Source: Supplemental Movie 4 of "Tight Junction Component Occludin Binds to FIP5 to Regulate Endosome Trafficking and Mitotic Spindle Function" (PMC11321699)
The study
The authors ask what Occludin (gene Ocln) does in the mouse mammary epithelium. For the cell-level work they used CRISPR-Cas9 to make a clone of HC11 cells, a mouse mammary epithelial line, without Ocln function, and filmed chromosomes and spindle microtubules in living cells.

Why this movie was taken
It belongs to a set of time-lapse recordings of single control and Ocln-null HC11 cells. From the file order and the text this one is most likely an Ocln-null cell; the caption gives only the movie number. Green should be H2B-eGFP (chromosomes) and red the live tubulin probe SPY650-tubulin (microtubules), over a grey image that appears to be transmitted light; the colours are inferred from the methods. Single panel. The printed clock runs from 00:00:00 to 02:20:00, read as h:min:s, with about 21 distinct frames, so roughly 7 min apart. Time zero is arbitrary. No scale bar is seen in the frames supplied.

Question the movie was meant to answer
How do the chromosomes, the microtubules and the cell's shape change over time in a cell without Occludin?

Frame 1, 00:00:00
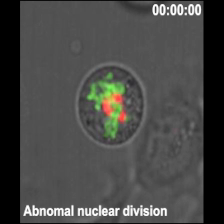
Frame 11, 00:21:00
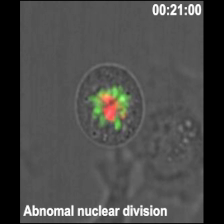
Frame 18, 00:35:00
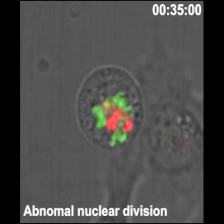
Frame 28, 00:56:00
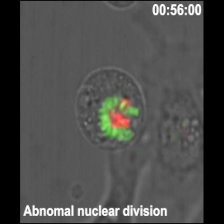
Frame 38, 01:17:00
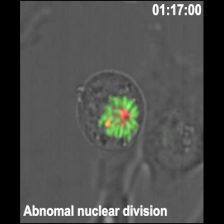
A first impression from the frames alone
Spindle poles seem to collapse and reopen repeatedly for more than an hour before three persist. Seen: tubulin goes from three close masses (0 min) to a two-lobed body (7-14 min), several foci (28-35 min), mostly one (42 min), two (49 min), two offset foci (77 min), one (84-91 min) and three (98-112 min). H2B rearranges between blocks, crescent and rosette. Known: kinesin-14 and dynein cluster extra centrosomes, while Eg5 pushes poles apart. Inference: opposing forces may be near balance, giving reversible monopolar and multipolar states instead of a single defect. A tumbling spindle seen in one plane could mimic some transitions, and 7 min sampling cannot support a period.

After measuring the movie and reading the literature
Changing spindle pole count may be tilt
In one dividing cell, most likely lacking Occludin, the number of visible spindle ends changes between one and three or more, but only some of the changes can be examined and the clearest one looks like ends coming into the focal slice rather than one end splitting.

One rounded mouse mammary cell, most likely Ocln-null, keeps condensed chromosomes for about 100 minutes and then breaks into three lobes. The first reader saw its spindle collapse to one pole and reopen repeatedly, and suggested opposing motors near balance.

What could not be tested comes first. There is no z-stack or centrosome marker, and the paper does not state the imaging plane. Tilting is therefore inferred, and no motor was tested.

The changing number of tubulin foci is real in the pixels: about three at 0 min, one at 42, 70 and 84-91, three at 98 and 105. That is three apparent reopenings in one cell. One speaks against splitting: from 91 to 98 min the visible focus keeps its place and signal (11,854 then 11,416) while two others appear elsewhere. One, 42-49 min, fits a split (31,495 to 27,497 plus 9,153). One, 70-77 min, is undecided. Entering the one-focus state, summed red falls three times of three, though the first is saturated and bleaching is possible. In-plane chromosome area drops from 1,128 to 736 px at 77-84 min and later returns to 1,092, as a moving section would give. The longest spacing is 28.3, 29.7 and 29.7 px at 28, 35 and 105 min.

Several measurements go the other way. Focus count and total red are uncorrelated (rho 0.07). From 0 to 14 min foci become fewer while red hardly changes, as in real clustering. Chromosome area rises at 42 min. Spacing is only 20.6 px at 0 and 25.0 at 98 min.

The paper's other movies show that false counts occur. In Movie 1 an Ocln-null cell shows two foci, one at 30 min, two again, then divides in two; this is one of five other cells. In Movie 2 spindle signal vanishes as focus shifts, and in Movie 9 a plate turns to a face-on rosette. None repeats the three-pole sequence.

Figure 3E appears to show this cell as an abnormal nuclear division without a pole count, and Figure 3H-K reports greater spindle tilt without Ocln. The nearest paper opened shows separated centrioles rejoining after mitotic delay in RPE1 cells, so clustering itself is known.

I judge a roughly three-pole spindle tilting through a section the likeliest main cause, about 60%. It is firmest for one reopening of three. Some true early clustering or one split stays open. The claim covers this cell only; z-stacks with a centrosome marker would decide.

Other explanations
(1) Truly reversible clustering and splitting as the main cause, about 20%. For: 1 of 3 reopenings (42-49 min) fits a split; near-constant red at 0-14 min; pole re-association is known. Against: 91-98 min; red sums fall rather than hold. Cause by kinesin-14, dynein or Eg5: untested, nothing in the movies bears on it.
(2) One-way change from a compact early spindle to a wider tripolar one, with tilt on top, about 15%. For: 20.6 px at 0 min against 28-30 later. Against: one early point, in projection.
(3) Bleaching, saturation, display scaling or dye loss as the main cause, about 5%. They affect sums and weaken early tests, but do not move foci or by themselves restore signal at 98-105 min. Microtubule regrowth at 98-105 min could raise the signal and is not excluded.
(4) Repeated or spliced frames: padding only; excluded as a cause.

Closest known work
Nearest, opened: PMC5474744, live RPE1 cells after mitotic delay, separated centrioles re-associate within 25 min; HSET keeps them clustered. Same: poles coming together in long mitosis. Differs: centriole marker, drug delay, no Ocln loss. Left as new: only the possibility of repeated opening and closing, which is not established here.
PMC2719800 (opened passages): multipolar prometaphases proposed to coalesce before bipolar anaphase in cancer cells; here the division is three-way.
PMC10541884 (opened passages): transient multipolar spindles after mild replication stress.
PMC6890460 (opened passages): full-length OCLN loss impairs spindle pole morphology and microtubules and prolongs M-phase in cortex.
PMC4198083 and PMC9393730 (not opened; abstracts): live spindle fragmentation after CENP-W loss; HSET may not oppose Eg5 in RPE-1.

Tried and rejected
Focus count against red total: no correlation (rho 0.07, p 0.80), so no general support for 'red falls when foci are lost'. Red total against H2B area: rho -0.21, p 0.42, also no support. The transmitted-light halo changed (12.4 to about 3 to 9.9) but could not be turned into height. Fixed-threshold blobs merge touching poles, so local maxima gave the counts. The spacing check allows a constant shape but cannot prove one. Movie 5 was no use for spindles. My first draft said red rises and falls with focus count in general, and gave tilt 75%; the measurements do not carry that, and both are narrowed.

